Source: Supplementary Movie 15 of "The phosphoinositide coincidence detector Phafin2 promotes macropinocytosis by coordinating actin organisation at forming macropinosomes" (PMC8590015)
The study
The authors film cultured human cells taking up fluid by macropinocytosis, in which membrane ruffles close into large vesicles (macropinosomes), and ask what Phafin2, a protein with a PH and a FYVE domain, does in it.

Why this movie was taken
It compares Phafin2 with the actin cytoskeleton in living cells. By the paper's methods these are hTERT-RPE1 cells, not lacking Phafin2, stimulated with hepatocyte growth factor (HGF) to increase macropinocytosis. Green is Phafin2-GFP; red is the actin marker Lifeact-mCherry. The left panel is the merge; the right panels appear to be an enlarged part of its lower region, green above and red below. Images are deconvolved. The printed clock runs from 0 to 357 s over 120 frames, about 3 s apart; the supplement says 5 s, so the interval, and with it the match to this caption and the red marker, is slightly unsure. No scale bar is visible.

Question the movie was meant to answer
Where and when do Phafin2 and actin appear on macropinosomes, relative to each other?

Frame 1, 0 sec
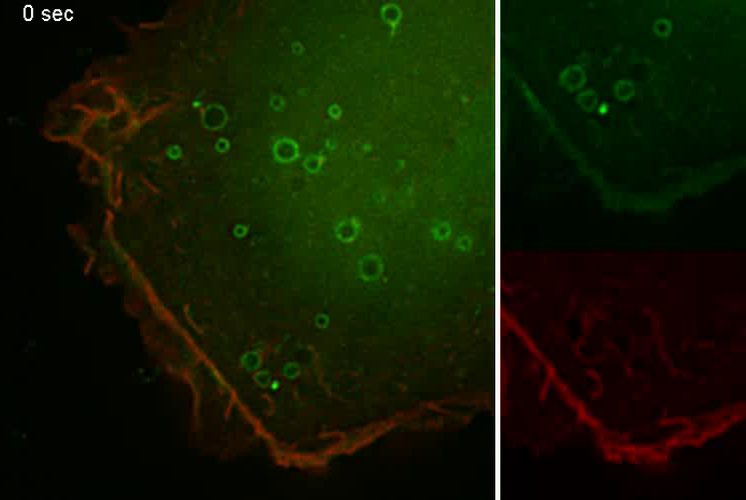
In this HGF-stimulated RPE1 cell, macropinocytosis is already under way, with ruffling at the margin and a stock of internalised vesicles inside. HGF is known to act through its receptor Met, driving PI3-kinase and Rac signalling. Branched actin then pushes the membrane into ruffles, some of which fold and seal around fluid. The new macropinosome must shed or pass through its actin coat as its phosphoinositides change and it matures. Phafin2's FYVE domain binds PI3P, a lipid of early endosomes, while its PH domain offers a second membrane contact. The movie can therefore test whether Phafin2 arrives while actin still surrounds a vesicle or only afterwards.

Lifeact marks dense actin along the cell edge and in a tangle of folds at one protruding corner. Phafin2 outlines many round vesicles deeper in the cytoplasm, most without an obvious actin coat, so these are probably older, PI3P-bearing macropinosomes. Near the margin, short curved actin filaments or folds lie among the Phafin2 rings, and one actin arc has no matching ring. A compact, intense Phafin2 spot sits close by; it could be a small or newly formed vesicle. Faint Phafin2 along the edge may reflect only cytosol in thicker folds. One frame cannot establish order.

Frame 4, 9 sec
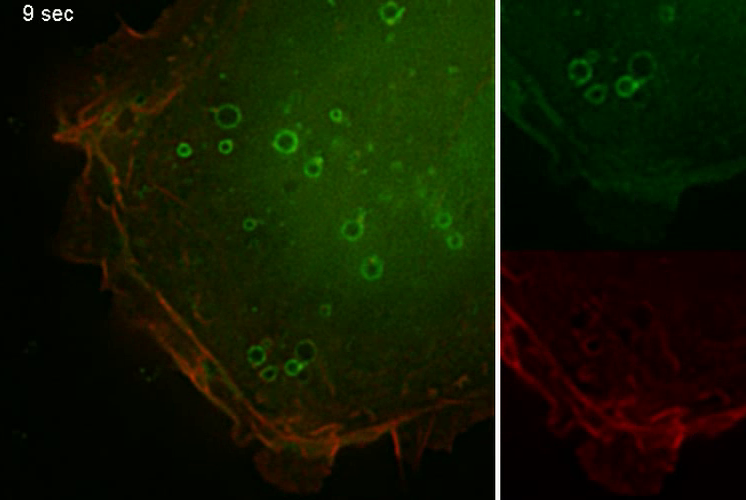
Phafin2 is loading onto one more macropinosome near the margin. A large vesicle, first little more than a dark space in the cytosol beside the group of rings, gains a faint Phafin2 rim by 6 s and a clearer one by 9 s. Lifeact follows only one side of it as a thin strand, so Phafin2 is accumulating here without a full actin coat, probably as PI3P builds up on an already sealed vesicle.

Other vesicles differ. One small Phafin2 ring carries an actin arc from the start and a nearly complete actin shell by 9 s, so the two can coexist. The intense Phafin2 spot dims sharply by 3 s and is lost by 9 s, while the uncoated actin arc beside it curls and fades. This could be a brief recruitment at a nascent vesicle, though leaving focus would look similar.

Meanwhile the cell pushes out a thin lamella at its lower corner and raises a second actin ridge along the flank, renewing the ruffles that could form later cups.

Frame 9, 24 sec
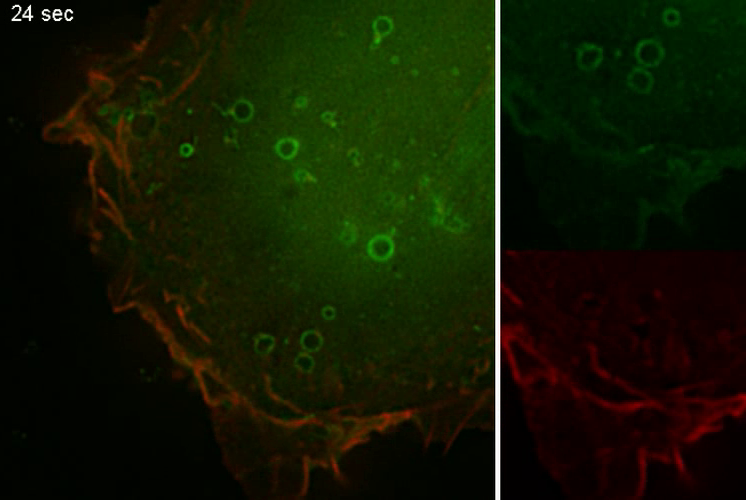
Macropinosomes near the margin are maturing and remodelling here while the edge keeps ruffling. The large vesicle that was just gaining Phafin2 now has an even, clearer rim by 21 to 24 s, as the actin strand beside it shortens and breaks up, leaving little more than a spot. This supports Phafin2 building up without a full actin coat, probably on PI3P. The actin-shelled vesicle goes the other way: its Phafin2 ring weakens from 12 s and is lost together with the shell between 18 and 21 s, yet a small dark space drifts on along the same path to 24 s. It has therefore probably shed both coats rather than left focus, so early Phafin2 need not stay.

The small, bright neighbour, touched at 9 s by a barely marked vesicle, is replaced at 12 s by a wider, dimmer, heart-shaped ring that rounds up by 21 s. This is probably fusion, spreading the same Phafin2 over more membrane. Deeper in, one Phafin2 vesicle extends a beaded tubule at 12 s that is soon reduced to separate spots, suggesting membrane being drawn off for recycling.

At the lower corner the lamella spreads and gains actin ribs. Behind it, an actin ridge separates from the edge and curves inward, possibly an early cup, but no closure is seen.

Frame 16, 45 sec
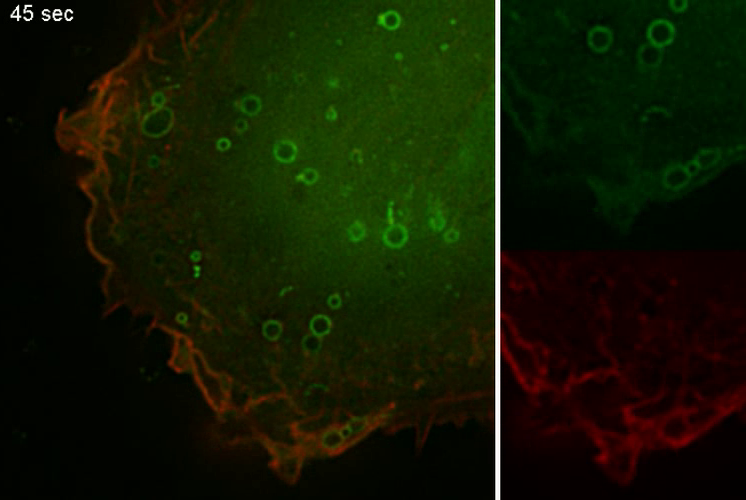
Phafin2 now marks vesicles while they still sit inside actin-rich ruffles. The lamella at the lower corner stops spreading and folds back from about 27 s. In the collapsing fold a faint Phafin2 ring appears near 30 s and sharpens by 42 s. By 45 s a short chain of rings lies there, the largest bordered by Lifeact. These are probably macropinosomes that have only just sealed, with Phafin2 joining before the surrounding actin clears. Closure itself is not resolved, and the actin may belong to the fold rather than to a true coat. This qualifies the earlier view that Phafin2 loads mainly on vesicles without much actin.

The inward-curving actin ridge breaks into strands without visibly closing a cup. A Phafin2 streak beside it bends into an arc by 45 s, perhaps a flattened vesicle or tubule.

Near the protruding corner, a large vesicle with a barely visible Phafin2 outline at 24 s gains a clear rim without a full actin shell. Deeper in, another vesicle carries a beaded Phafin2 tubule, consistent with continued membrane removal.

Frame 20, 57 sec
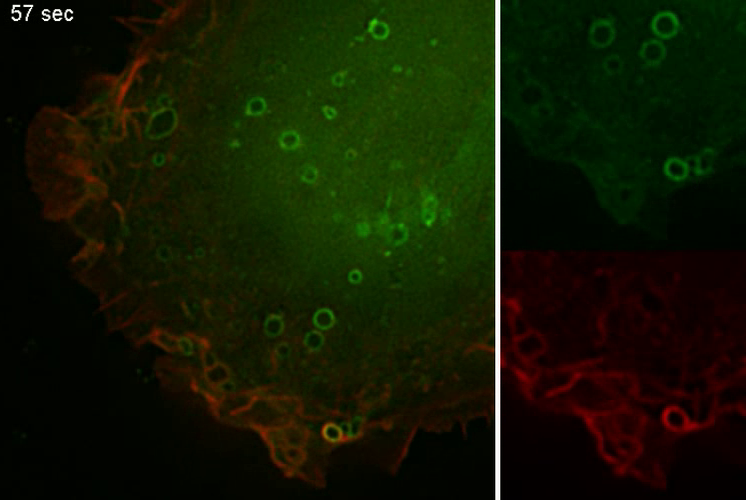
A Phafin2-positive macropinosome acquires a distinct actin coat. The largest vesicle in the collapsed fold had only a Lifeact border at 45 s. From 48 s actin tightens into a ring that stays with the vesicle to 57 s, while the surrounding fold thins and the Phafin2 rim brightens. This corrects my suggestion that the actin might belong only to the fold. The ring narrows slightly, so the actin may be squeezing or pushing the new vesicle inward. Near the protruding corner, the larger Phafin2-positive vesicle also gains a thin Lifeact rim from 48 s. The fold vesicle's smaller neighbours keep Phafin2 with little actin, so a shell is not uniform.

Farther in, where the first actin-shelled vesicle was last followed as a dark space, a faint small Phafin2 ring returns from 48 s without a shell. It is probably the same vesicle entering a second Phafin2 phase, although it was lost from view for several frames.

By 54 to 57 s, actin also encloses spaces along the flank and in the re-extending lower lamella. Phafin2 there is at most faint, consistent with cups or vesicles too young to have recruited it, though cytosol could give this outline.

Deeper in, two macropinosomes extend Phafin2 tubules that are shorter or lost by 57 s, consistent with membrane removal. The protruding corner spreads a fresh lamella.

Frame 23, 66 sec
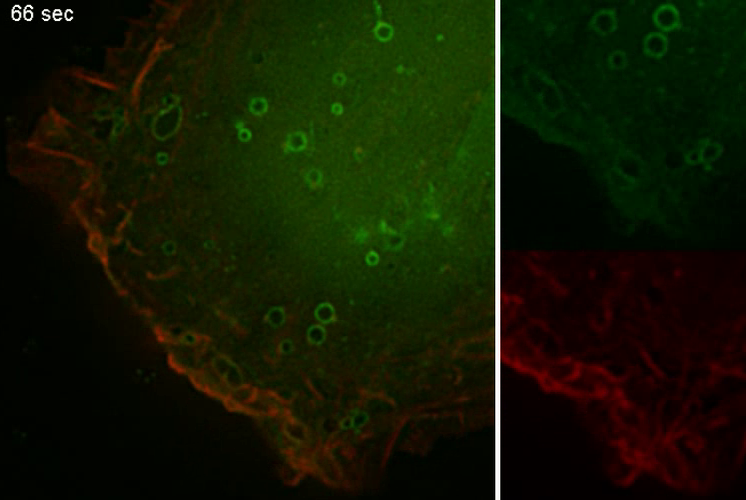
The actin-coated macropinosome sheds its shell, and Phafin2 leaves with it. Both rims are intact but dimmer at 60 s. By 63 s the Lifeact ring is faint and Phafin2 thinner, and by 66 s only a dark, nearly rimless space remains beside neighbours that keep their Phafin2. That space suggests the vesicle is still there and has lost its coat, rather than simply left focus. Phafin2 therefore makes a brief first visit during the actin phase, about 15 to 20 s here. Work from the same group describes such a two-phase pattern, first on nascent macropinosomes directly after scission and later on endosome-like ones (PMC8325962). In their companion movie with the PI3P-producing kinase VPS34 inhibited, Phafin2 rings still form near the margin, so the first visit does not need that kinase. The first actin-shelled vesicle supports the pattern: the small ring that reappeared in its place brightens through 60 to 66 s with no shell.

Along the flank, the actin ring around an enclosed space thins from 63 s, while a faint Phafin2 outline, now elongated, becomes clearer. The lower lamella collapses into a tangle of actin strands around another faintly outlined space, while the protruding corner advances and folds into new ridges.

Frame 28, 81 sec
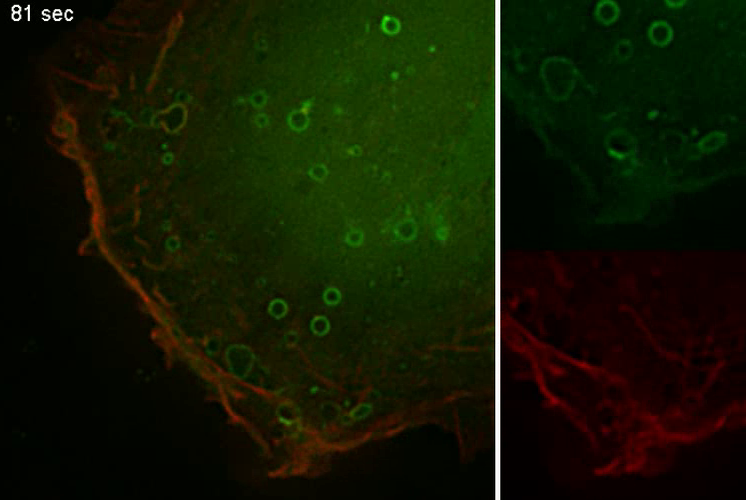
The youngest macropinosomes are sorting themselves by stage, with Phafin2 building up as actin lets go. The vesicle enclosed along the flank sheds its remaining actin ring by 72 s while its Phafin2 rim turns from a faint elongated outline into a rounder, clearer one, and it now lies inside the marginal actin bundles. That suggests it has sealed and relaxed into a free vesicle. The space in the lower fold also gains Phafin2, outlined by 69 s and brightest as a patch on one side at 81 s, while actin still surrounds it.

The vesicle that lost both coats stays as a dark space until a faint Phafin2 outline appears at about 81 s. If it persists, this is a second recruitment, probably to accumulating PI3P.

The large vesicle near the protruding corner, Phafin2-positive for some 50 s already, becomes smaller and angular as Lifeact strengthens from 72 s into a ring along its rim, with a Phafin2 tubule at its side. Actin can therefore tighten around a macropinosome well after its first Phafin2 has arrived. The corner's lamella collapses from 72 s into a compact edge.

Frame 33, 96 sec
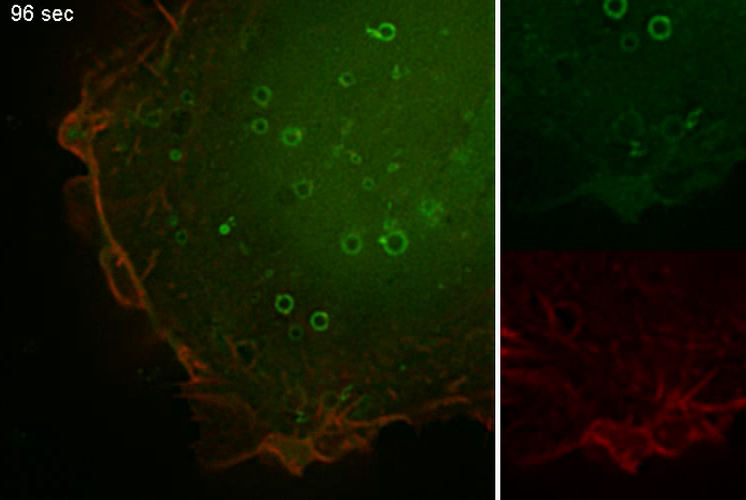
The newest large macropinosomes now exchange Phafin2 for actin or lose both. The flank vesicle keeps its Phafin2 rim to 87 s, but Lifeact gathers around it again as the vesicle shrinks and becomes angular. Phafin2 then fades from 90 s and is almost gone by 96 s, while the actin ring remains. My reading of this vesicle as relaxed and free was therefore premature. Near the protruding corner, the actin-ringed vesicle is pinched into two unequal lobes at 84 to 87 s, then loses actin and Phafin2 together by 93 s, leaving a dark space. Actin probably squeezes both vesicles, perhaps forcing them inward through narrow gaps in the cortex.

In the lower fold, the first fold vesicle to shed both coats completes its faint new Phafin2 outline by 84 s and keeps it to 96 s, with no shell of its own. This is therefore a second recruitment, probably to accumulating PI3P. Its neighbour's round outline persists faintly, while the bright patch on its side crumples into short streaks, perhaps a tubule or flattened vesicle pressed against it.

The older inner rings mostly persist, and one extends a tubule by 93 s. The cell meanwhile spreads a ribbed lamella beside the fold and curls a flank ruffle into an actin loop, a possible new cup.

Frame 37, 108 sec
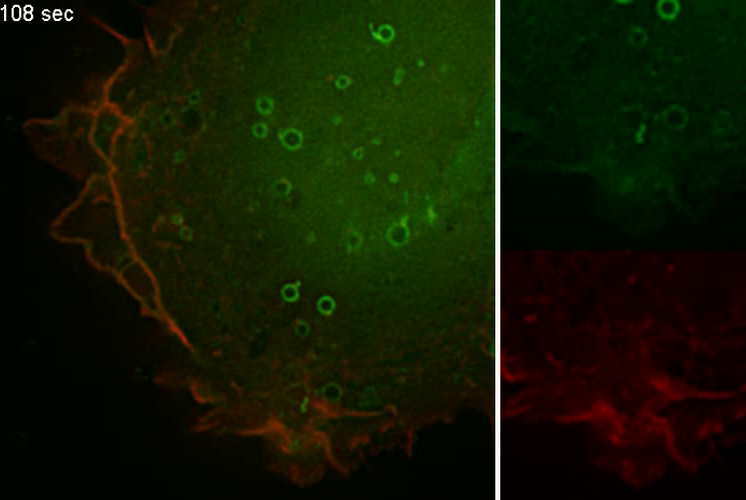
The flank macropinosome finishes its early phase by dropping its actin. Lifeact still surrounds it at 99 s, is reduced to one side by 102 s and is gone by 105 s, leaving a dark, unmarked space. Like the earlier coated vesicle, it probably remains inside the cell between an early Phafin2 visit and any later PI3P-dependent one. Here actin clearly outlasts Phafin2, so their departures need not coincide.

In the lower fold, the macropinosome that was coated at 48 to 60 s strengthens its second Phafin2 rim into a round, clear ring by 108 s as the faint fold actin around it weakens. Beside it, a larger vesicle's faint outline is thinning, and the Phafin2 streak at its side draws into a short beaded rod. That streak may be a tubule or a compressed vesicle.

Deeper vesicles keep Phafin2 without actin shells, and three bear buds or tubules at 108 s, consistent with continuing membrane removal. Meanwhile the ribbed lower lamella retracts while the flank and protruding corner spread new actin-edged lamellae; the flank loop stays at the margin, with no closure resolved.

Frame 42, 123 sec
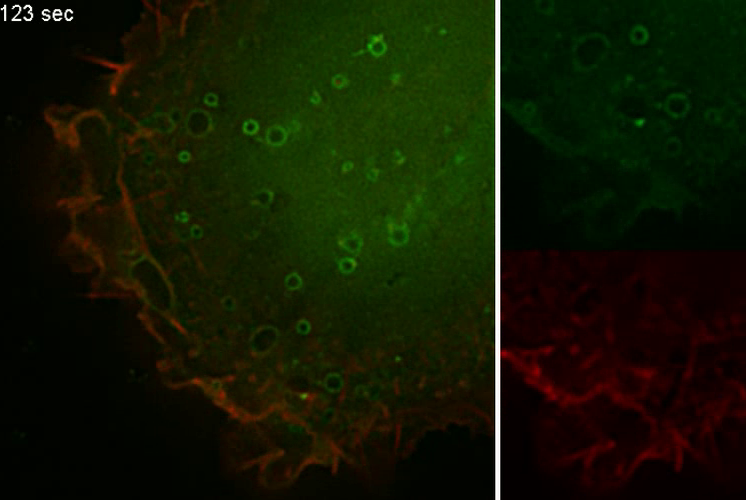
Two large macropinosomes that had lost their early coats now regain Phafin2, this time without visible actin shells. The flank vesicle, unmarked after shedding actin at 105 s, shows a faint rim around 114 to 117 s and a complete one by 120 to 123 s, while Lifeact shows only a dark hole there. Near the protruding corner, another dark space gains a rim from about 114 s and is probably the vesicle that faded earlier. This is the clearest evidence yet for a second recruitment, probably to accumulating PI3P, as distinct from the brief first visit.

In the lower fold, the beaded Phafin2 rod condenses into a spot beside a nearly rimless dark space, which may be between the two phases. Along the flank, actin around the elongated enclosed space thins while a Phafin2 outline strengthens from 120 s, possibly a first visit, although closure is unresolved.

One inner vesicle moves beside a larger one, without visible fusion, and another extends a tubule. The lower lamella spreads, then folds from 120 s.

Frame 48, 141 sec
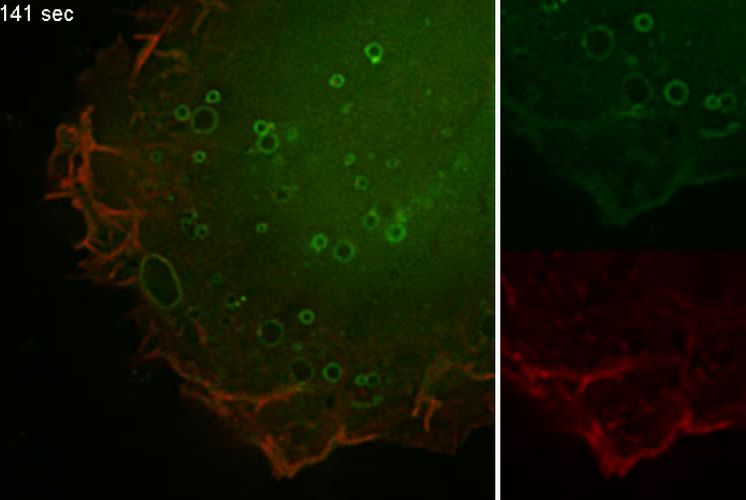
The cell has probably sealed its largest macropinosome yet, about 3 µm across. The elongated space along the flank rounds into a smooth oval between 126 and 141 s. Its Phafin2 rim becomes continuous and bright while the adjoining actin strand shortens and disappears. Lifeact is not lost, however: a thin ring of it follows the vesicle's outline along with Phafin2. The small loop at its outer pole is also lost by 138 s, perhaps as leftover membrane detaches or merges, though no pinch-off is resolved. Phafin2 is known to join nascent macropinosomes directly after scission (PMC8325962), so its even rim fits a sealed vesicle. This is the early visit, beginning as thick ruffle actin gives way to a thin coat.

In the lower fold, the nearly rimless vesicle regains a faint Phafin2 outline by 138 to 141 s, without an actin shell, so it may be another case of second recruitment. The vesicles that regained Phafin2 earlier keep it, favouring a more lasting lipid signal, probably PI3P. Deeper in, a small vesicle distorts around 132 to 135 s, then rests against its larger neighbour, still unfused.

The protruding corner's broad lamella collapses into branching actin ridges, while the lower lamella folds into a pointed edge.

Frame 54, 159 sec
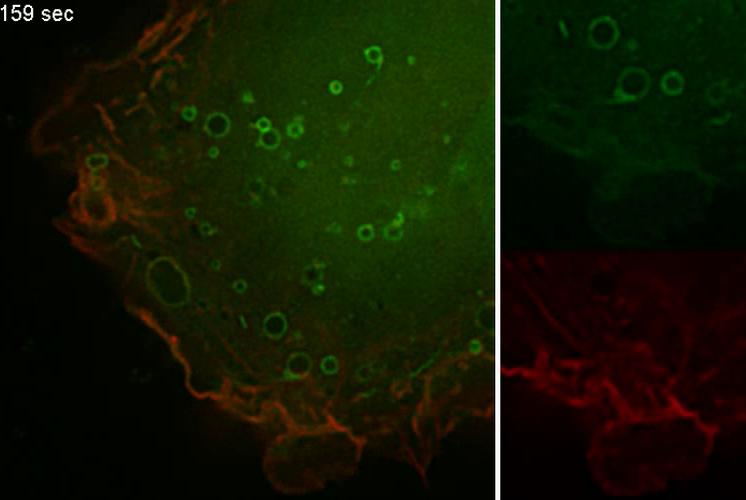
The macropinosomes that regained Phafin2 now strengthen their rims without actin shells. The lower-fold vesicle, barely outlined at 141 s, has a clear rim by 156 to 159 s, supporting another second recruitment, probably as PI3P accumulates. A Phafin2 streak at its base from about 153 s may be a tubule or a flattened neighbour.

The largest flank vesicle, by contrast, wears both proteins. Its thin Lifeact ring becomes complete and strongest at 150 to 156 s, when its Phafin2 rim is also brightest, and both weaken by 159 s as the vesicle moves away from the receding margin. Its early Phafin2 visit therefore overlaps an actin coat, as on the smaller macropinosomes, and the two are beginning to leave together.

In the protruding corner, a new Phafin2 ring appears within tangled actin around 150 to 153 s, with a second below it by 159 s, again placing early Phafin2 inside ruffles.

Deeper in, a small vesicle travels inward to a larger one, fusion unresolved, while another vesicle extends a long tubule. The lower folds collapse from 153 s as a rounded, weakly actin-edged protrusion swells out, perhaps a lamella or bleb.

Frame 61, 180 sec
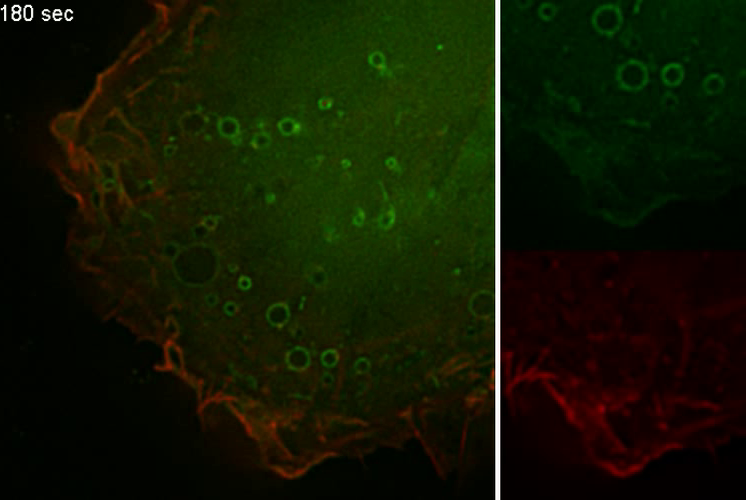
The largest macropinosome ends its early phase, shedding actin and Phafin2 together while rounding up and moving inward. Both rims thin from 162 s and are nearly gone from 168 to 174 s, leaving a dark oval that becomes almost circular. A weak Phafin2 outline returns by 180 s without Lifeact, possibly the start of a second recruitment. This is the same order as on smaller vesicles: early Phafin2 with an actin coat, a nearly unmarked interval, then Phafin2 alone. The rounding suggests that the vesicle is relaxing once its own coat is gone and it is clear of the marginal actin.

In the lower fold, the vesicle in its second phase keeps an even rim and loses the streak at its base. A smaller neighbour, little more than a dark spot until about 174 s, gains a clear Phafin2 ring by 180 s without visible actin, probably as PI3P accumulates.

At the margin, the rounded protrusion fades and an actin-edged lamella takes its place from 174 s. A narrow actin loop forms along the flank, possibly a new cup, with no closure resolved.

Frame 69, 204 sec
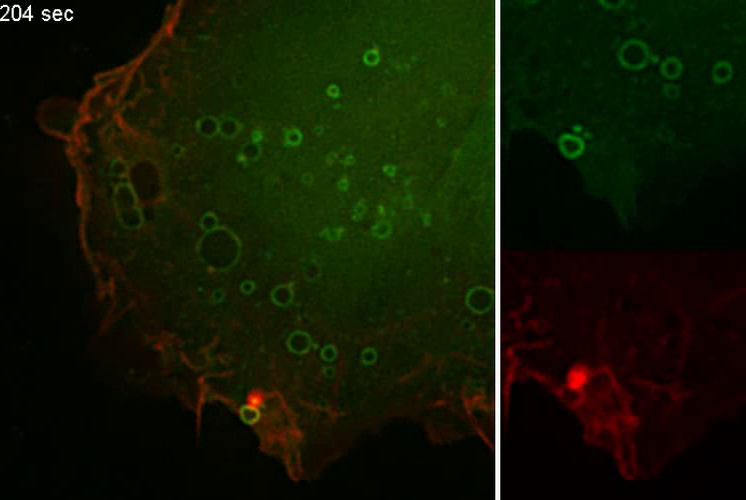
A new macropinosome in the lower fold runs through Phafin2 and then actin within about 12 s. A ruffle curls into an actin arc at 189 s, and by 192 s a Phafin2 ring lies inside weak Lifeact. Actin closes round it at 198 s, and by 201 s an intense, narrow shell encloses one lobe while a second, small and dim Phafin2 lobe bulges out beside it. At 204 s the shelled lobe has collapsed into a bright actin spot with only specks of Phafin2, while the other has swollen within 3 s into a full-sized ring with strong Phafin2 and little actin. The contracting shell has probably squeezed fluid and membrane from one lobe into the other, or from one vesicle into a fused neighbour.

The largest flank macropinosome regains a complete Phafin2 rim without a distinct shell, confirming its second recruitment. Near the protruding corner, actin outlines a large space with little Phafin2, beside a chain of Phafin2-positive vesicles with little actin. The corner's folds retract, and a rounded, bleb-like protrusion appears by 204 s.

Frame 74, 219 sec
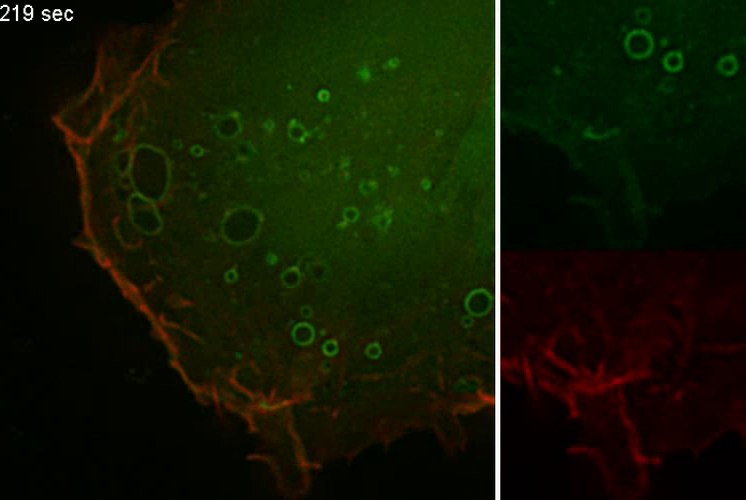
The macropinosome left beside the bright actin spot now swaps its own Phafin2 for actin. Its Phafin2 rim weakens at 207 s as Lifeact encircles it. By 210 s the actin ring is intense and Phafin2 faint, and by 213 s only specks remain. The shell is gone by 216 s, merged into a tangle of actin bundles beside a small, nearly unmarked space. If this vesicle took in the contents of the collapsed lobe, as seems likely, actin has simply moved on to the part still holding fluid. A Phafin2 streak along the actin by 219 s could be a flattened remnant.

Near the protruding corner, the large actin-lined space gains a complete Phafin2 rim as its actin thins, which is probably a first visit to a newly sealed macropinosome.

Fusion now looks likely. Two touching inner vesicles form one elongated outline at 213 s and a single ring by 216 s. The largest macropinosome appears to absorb its small neighbour by 207 s, briefly elongating toward it before rounding. Their shared PI3P-bearing, actin-free state probably favours merging.

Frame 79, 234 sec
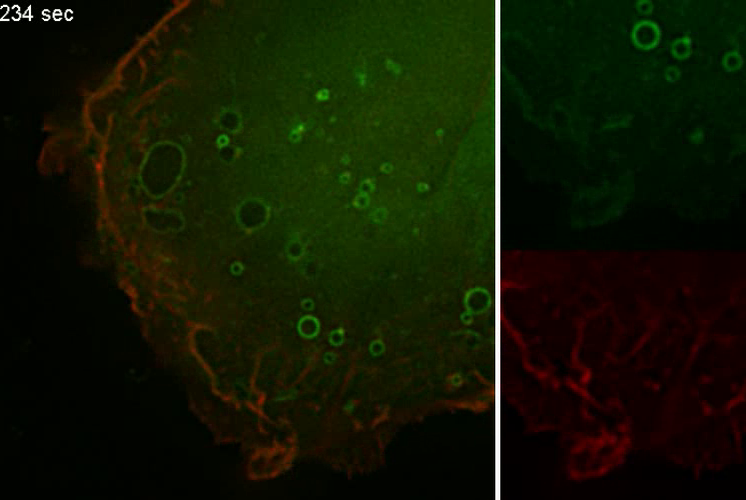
Macropinosomes near the protruding corner are taking different paths after a shared Phafin2-positive phase. The large one keeps its complete rim without an actin shell and drifts inward. The vesicle below it dims by 225 s with flecks of actin alongside, then separates and lies flattened under a faint Phafin2 rim by 228 to 234 s. It may be losing membrane or fluid or being compressed, though tilting would look similar.

The largest flank macropinosome also moves inward with its Phafin2. Nearer the lower fold, a barely visible vesicle gains a clear small ring by 234 s without distinct actin, consistent with PI3P build-up; its history is unclear. The Phafin2 streak outlasts the actin bundle beside it, so it probably marks membrane, such as a flattened vesicle or tubule.

Deeper in, a small bright vesicle travels to a larger one without visible fusion.

Flank actin splits into loops, then breaks into scattered folds from 231 s. The lower protrusion curls into an actin-rich loop by 234 s, possibly a cup, with only faint, perhaps cytosolic, Phafin2.

